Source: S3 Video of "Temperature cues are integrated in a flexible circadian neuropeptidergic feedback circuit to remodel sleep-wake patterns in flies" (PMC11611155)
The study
The authors use a brain connectome, genetics, sleep recording and live calcium imaging in adult male flies to ask how temperature-sensing neurons and circadian neurons communicate. LPNs (lateral posterior neurons) are circadian neurons; ACs (anterior cells) are heat-sensitive neurons.

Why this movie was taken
It tests whether there is a functional link from ACs to LPNs. Two-photon imaging in live flies. LPNs carry the calcium sensor GCaMP6s (R65D05-LexA), shown in false colour on dark blue; no colour scale is given. CsChrimson is a channel opened by red light (630 nm LED). Bottom left: control, Uas-CsChrimson without a Gal4 driver. Bottom right: TrpA1.sh-Gal4 drives CsChrimson in ACs and also in many other brain neurons. Dotted outlines appear to mark the LPN cell bodies. Top: green neurons in a grey brain outline, probably reconstructed LPNs, with a dashed box probably showing the imaged region. Z-stacks of 10 frames, 1.1 s intervals; light timing and scale are not given.

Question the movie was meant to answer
Does the calcium signal in LPN cell bodies differ between the two genotypes when red light is given, and if so, how?

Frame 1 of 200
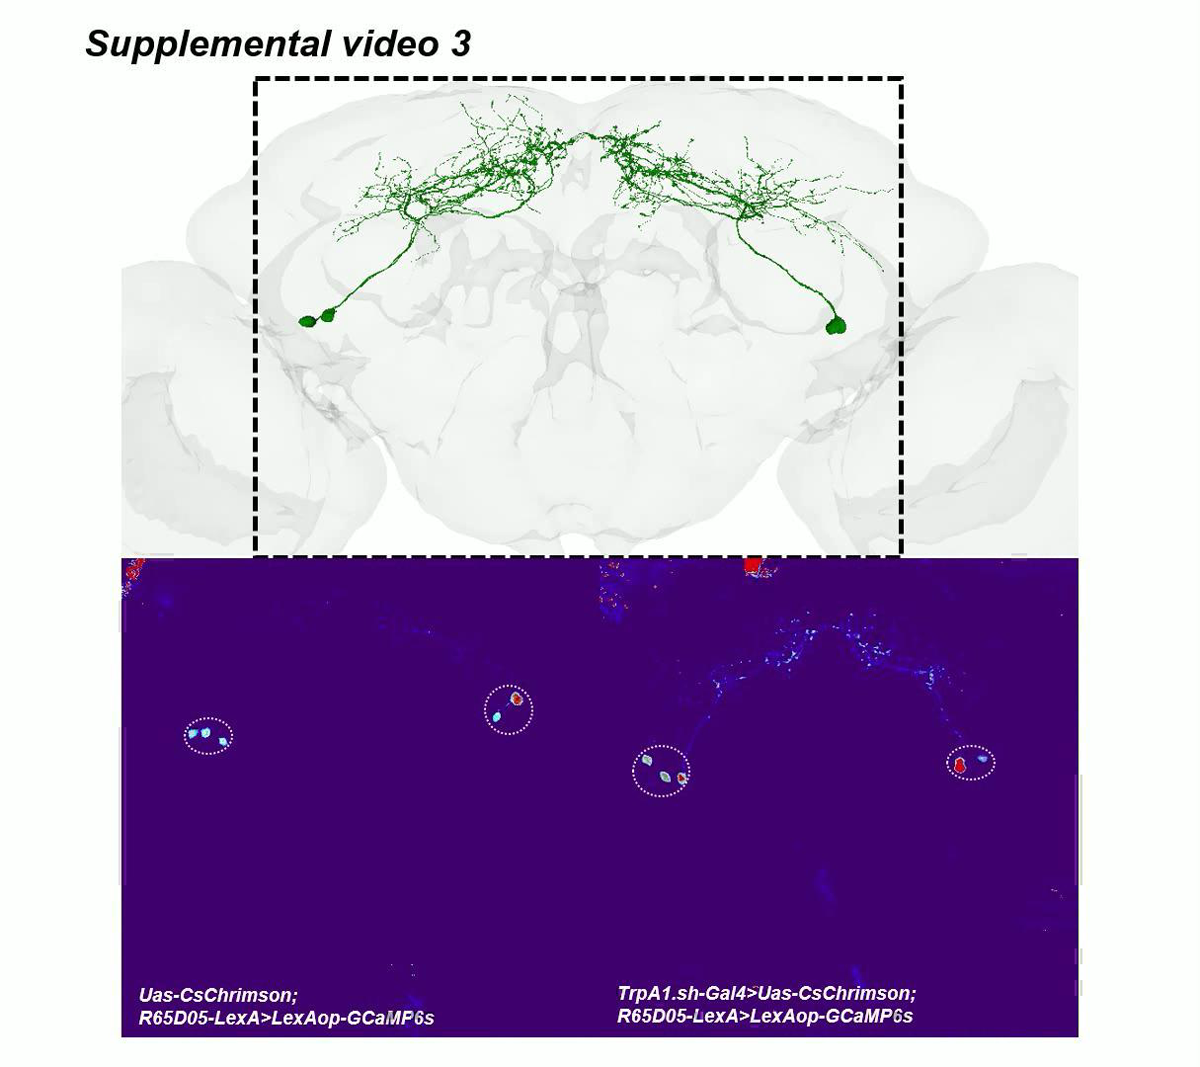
LPNs are a small cluster of circadian neurons in each brain hemisphere, normally three per side (PMC3867552). Each sends a neurite from a lateral cell body up into the dorsal brain, where the reconstruction shows fine arbors branching toward the midline. ACs sense heat through the channel TrpA1, so warming normally depolarises them; the experiment asks whether that activity reaches LPNs. Red light replaces heat: CsChrimson lets cations into the cells that carry it, and GCaMP6s in LPNs reports calcium, which usually rises with firing and falls when firing is suppressed. Without Gal4, the control should reveal any effect of the light itself. Besides ACs, some studies find the driver in LNd, s-LNv and DN1a clock neurons, while another finds it in no clock neurons; LPNs are not on the list (PMC5666710). A response would therefore show a functional link from the TrpA1.sh population, not a direct AC synapse.

At the start, LPNs in both flies already give a measurable signal, with three cell bodies outlined in one hemisphere and two in the other. Brightness differs between neighbouring cells, probably through differing resting calcium, sensor level or focal depth. The driver fly also shows a dorsal arbor that is barely detectable in the control, but one frame cannot separate activity from expression or imaging depth. With light timing unknown, I take this as a provisional baseline; each cell is best compared with itself.

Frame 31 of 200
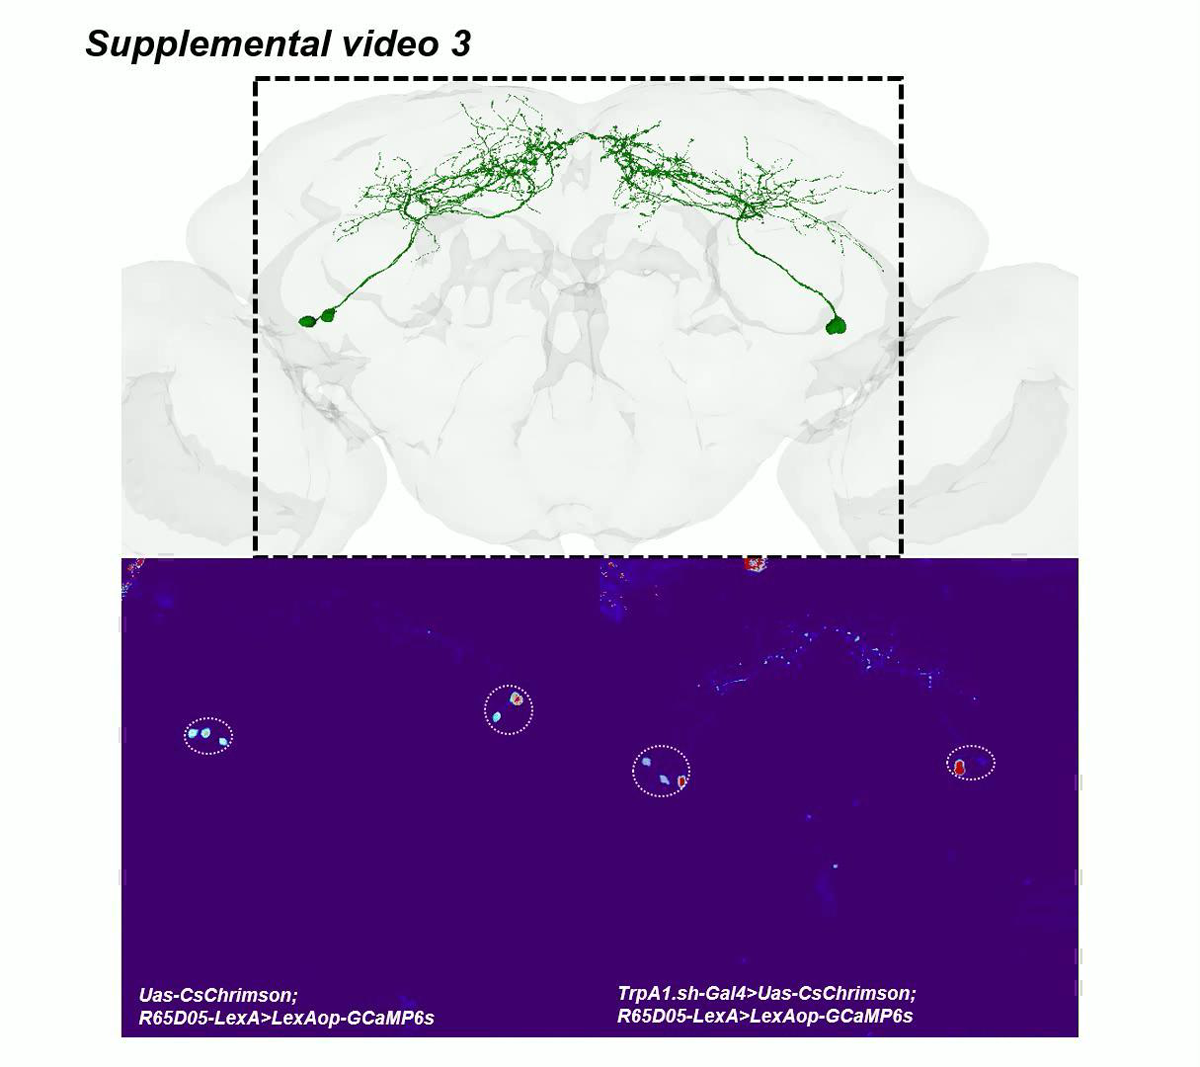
Some LPNs in the driver fly are losing GCaMP6s signal, but that brain is also shifting, so falling calcium is not the only reading. Two of the three outlined cell bodies in one hemisphere dim step by step, the weaker cell in the other hemisphere nearly disappears, and the dorsal arbor and its connecting neurites fade to about half their detectable area. Over the same images the cells and arbor move together by about a fifth of a cell width, and a bright patch at the dorsal midline, away from the outlined LPNs, fades too. The third cell in the first cluster does not fall steadily, and the strongest cell opposite stays at the top of the display range, where a modest drop could be hidden. Control LPNs hold theirs apart from fluctuation in their brightest cell.

Movement out of focus, perhaps with bleaching, therefore probably explains part of the decline. Less firing, either spontaneous or through inhibition by TrpA1.sh neurons, remains possible, and GCaMP6s itself reports falling calcium slowly. Without light timing I cannot call this a response to CsChrimson; so far, nothing suggests excitation of LPNs.

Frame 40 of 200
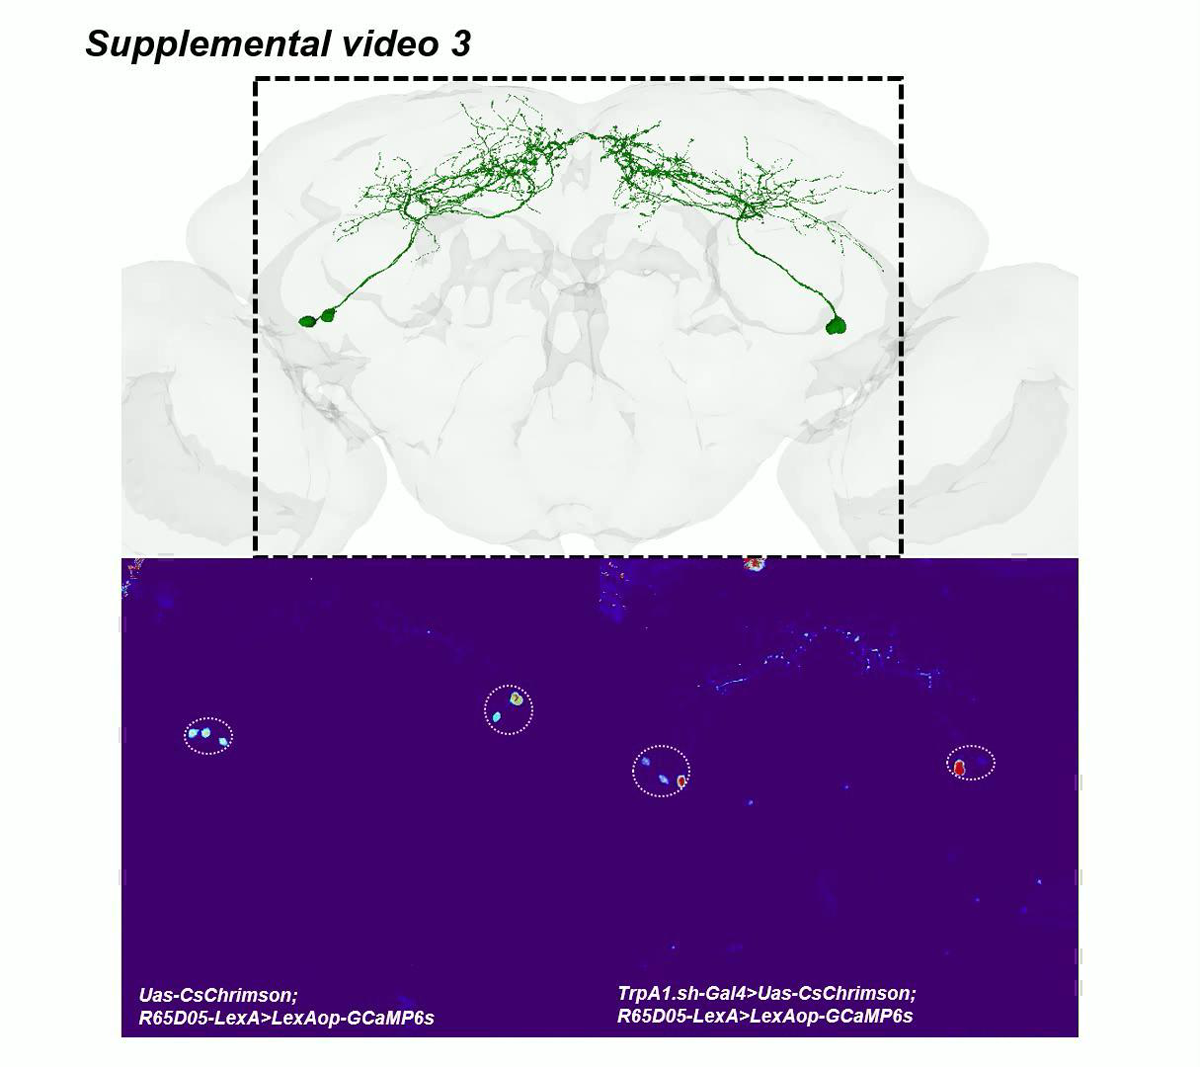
Little changed in either fly's LPNs over these nine frames, and no abrupt calcium response appears. In the driver fly, the dimmer LPNs stay low: the outermost cell of the three-cell cluster is slightly weaker, its middle neighbour is about the same, and the faint cell opposite remains barely detectable. The two brightest cells still give a strong signal, and the dorsal arbor keeps much the same pattern of bright points, so the earlier fading there has not clearly continued.

Control LPNs also persist, with their brightest cell somewhat lower, within the fluctuation it showed before. A fast, strong drive from TrpA1.sh neurons would be expected to move several LPNs together, so either the light is not yet on or its effect is weak. The slow drift in the dim cells fits bleaching, a focus change or spontaneously falling activity at least as well as inhibition, and I would still treat this as a possible baseline.

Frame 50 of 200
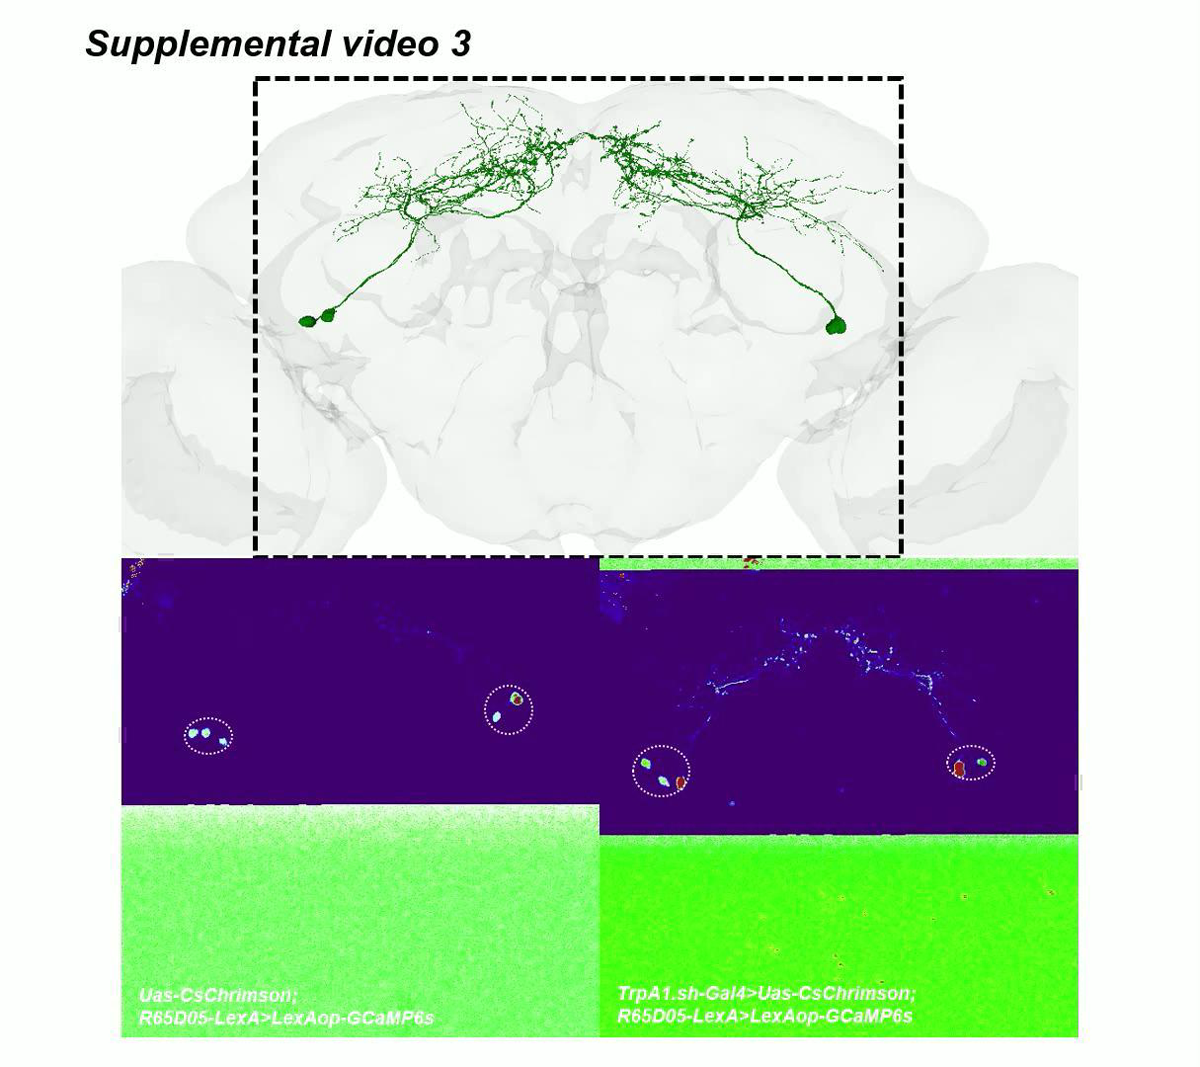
Driver-fly LPNs are now gaining calcium together, the first sign that activating TrpA1.sh neurons excites them. Both dim cells of the three-cell cluster brighten, the nearly invisible cell opposite becomes distinct, and the detectable dorsal arbor roughly triples in area, to about one and a half times its extent in the first image. Signal also strengthens along the neurites leading to the cell bodies. The two strongest cells are at or near the display ceiling, so their increase cannot be judged.

Broad bands across part of both images are probably LED light reaching the detector, suggesting that both flies are illuminated. Control LPNs brighten slightly as well: the weaker cell beside the brightest one steps up most clearly and the three-cell cluster a little, although these cells were nearly steady before. Stray light added to the image, or a response to red light itself, may therefore give a small part of the signal. The driver-fly gain is far larger, and its background stays dark.

Probably CsChrimson depolarises the TrpA1.sh neurons, whose transmitter output then depolarises LPNs, directly or through intermediates. The driver brain also shifts by about a fifth of a cell width in this step, so a focus change could add to the rise. The earlier slow dimming now looks like pre-light drift rather than inhibition.

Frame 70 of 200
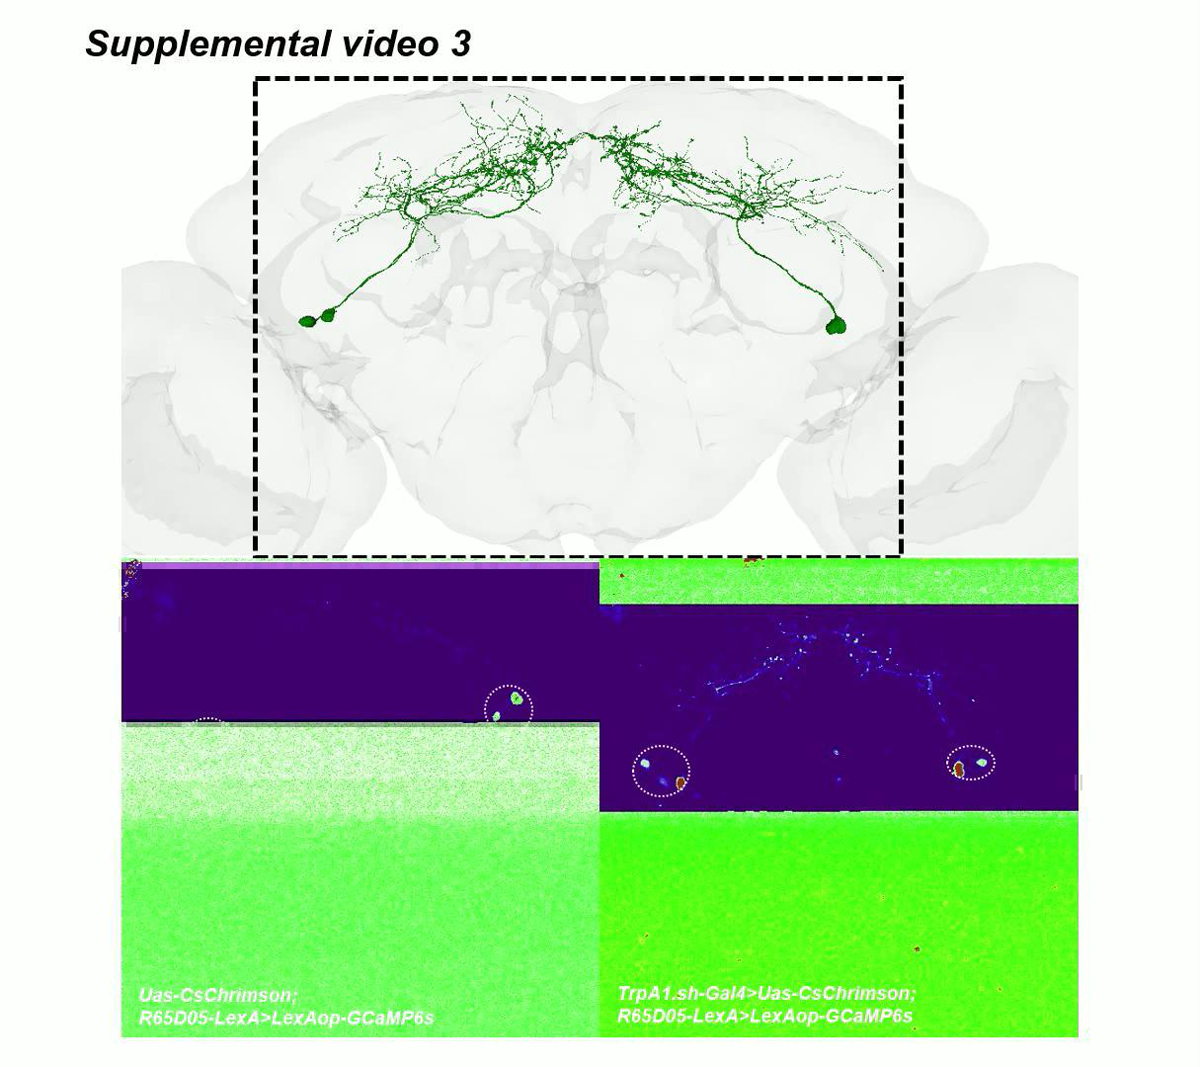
The driver-fly LPNs are not holding their calcium gain, even though the bands suggest the LED is still reaching both flies. The middle cell of the three-cell cluster drops back first and is dim again by frame 60. Its outer neighbour and the weaker cell opposite stay raised longer and have only partly faded by now. The dorsal arbor shrinks to about half its peak extent, while the two strongest cells remain near the display ceiling. The excitation looks transient and differs in duration between cells; the brain hardly moves in these images, so a sideways shift does not explain the middle cell's early loss.

If light delivery is unchanged, the drive is probably adapting, through CsChrimson desensitisation, depletion of transmitter from the TrpA1.sh neurons, or recruited inhibition. Pulsed light, bleaching or a change in depth could also contribute.

Control LPNs keep their slight gain at frame 60, before the light band reaches the weaker cell and hides their three-cell cluster; their brightest cell dims modestly, within its earlier range. The control's small step shows none of the driver fly's early single-cell loss, which supports a driver-dependent component on top of any effect of the light.

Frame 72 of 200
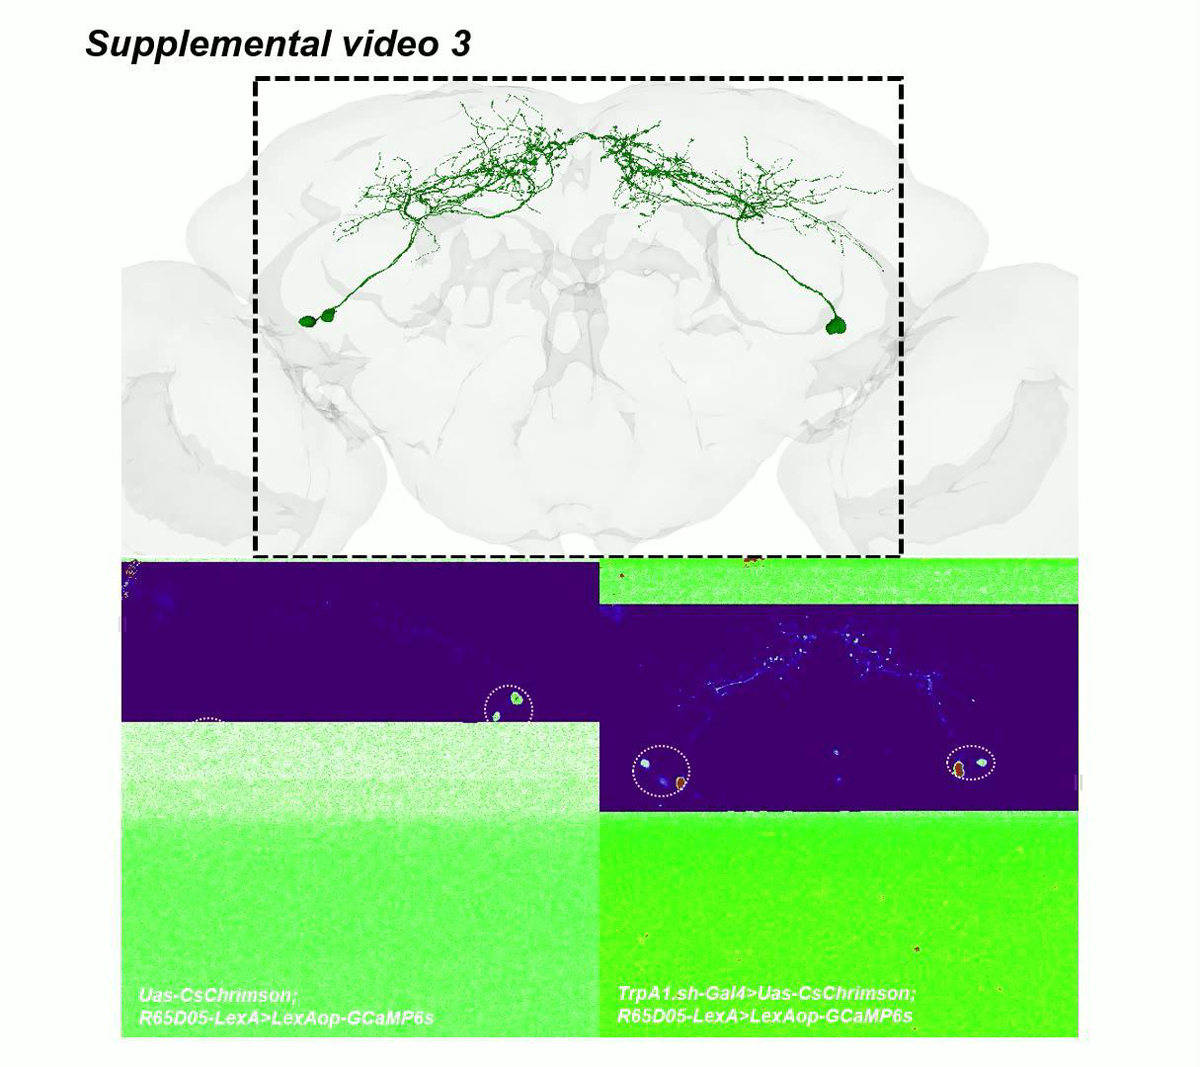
LPN calcium cannot be followed across these two frames, because both show the same recorded image in both flies. The movie has been changing only about every ten frames, so the image that appeared at frame 70 is simply still on display. The dim middle cell of the driver fly's three-cell cluster, the intermediate signal of its outer neighbour and of the weaker cell opposite, and the pattern of the dorsal arbor are therefore the measurement already described, not a new one.

The stillness is not evidence that TrpA1.sh neurons are sustaining their drive, nor that LPN excitation has settled; it leaves open whether the partial loss since frame 50 is continuing. The unchanged LED bands add nothing about illumination either. The control is equally uninformative here, with its three-cell cluster still hidden by the light band. The next recorded image is needed to tell a plateau from continuing adaptation.

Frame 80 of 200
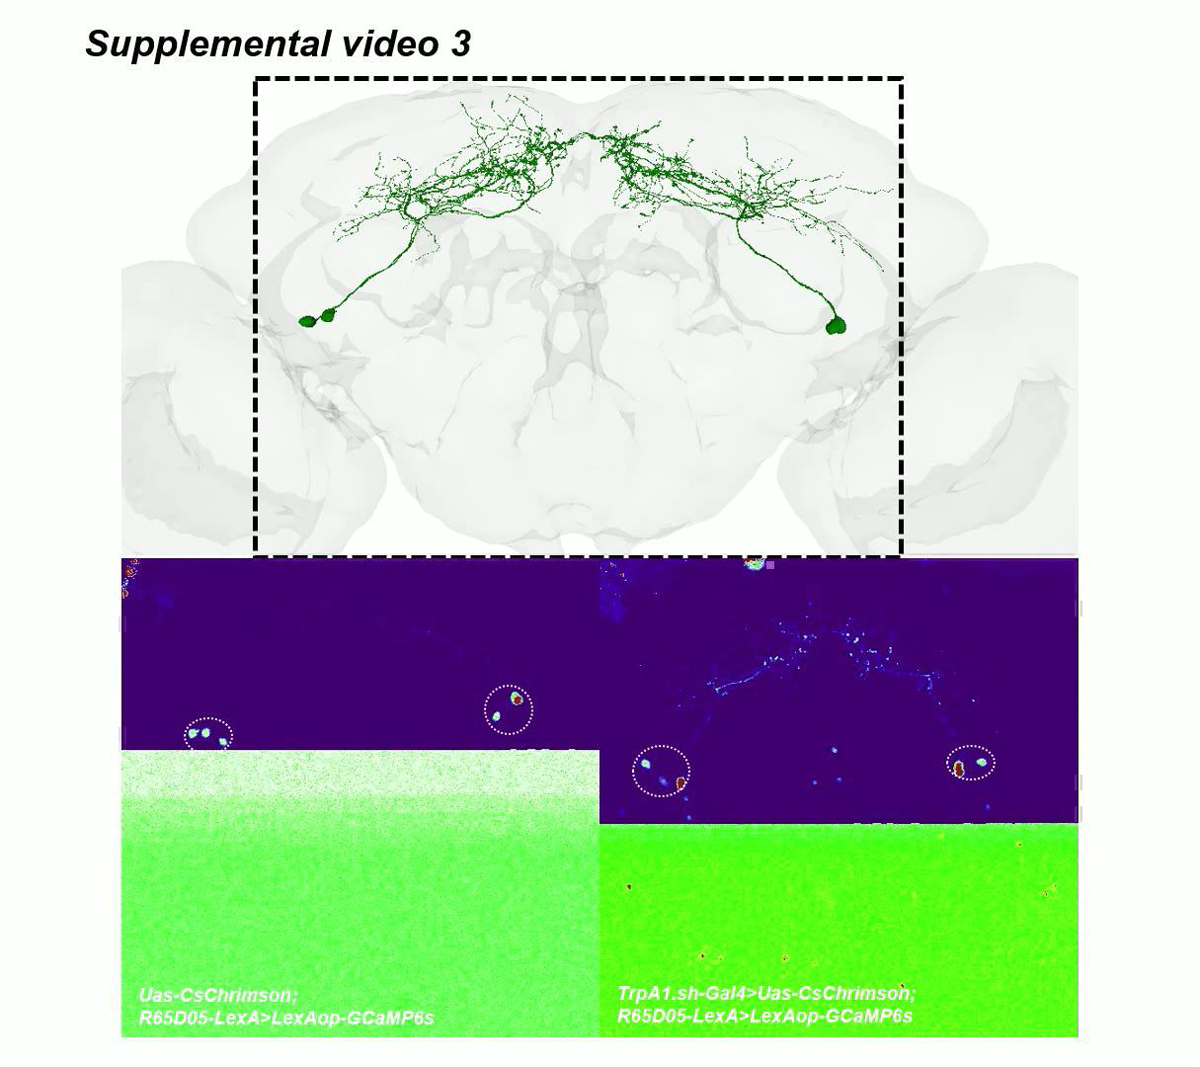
The driver-fly LPNs have nearly stopped losing calcium: from the image at frame 70 to the one at frame 80, there is no second surge and no further clear decline. The outer cell of the three-cell cluster and the weaker cell opposite keep their signal, the middle cell stays dim with at most a slight gain, and the dorsal arbor keeps its pattern of bright points. Two successive images are a short plateau, but they weaken the idea of steadily continuing adaptation. TrpA1.sh neurons are probably still driving some LPNs at a reduced level, balanced by calcium clearance. The sharp band edges, which shift between images, suggest the LED switches during scanning, so the drive may be pulsed and smoothed by slow GCaMP6s.

The control's three-cell cluster is visible again, all three cells distinct, so both hemispheres can be compared. Its two fully exposed cells and the weaker LPN opposite remain slightly brighter than before the light, which again suggests a small effect of the light itself or stray light in the image. The brightest control LPN has risen back to the display ceiling, as it did before the light, and looks like separate fluctuation.

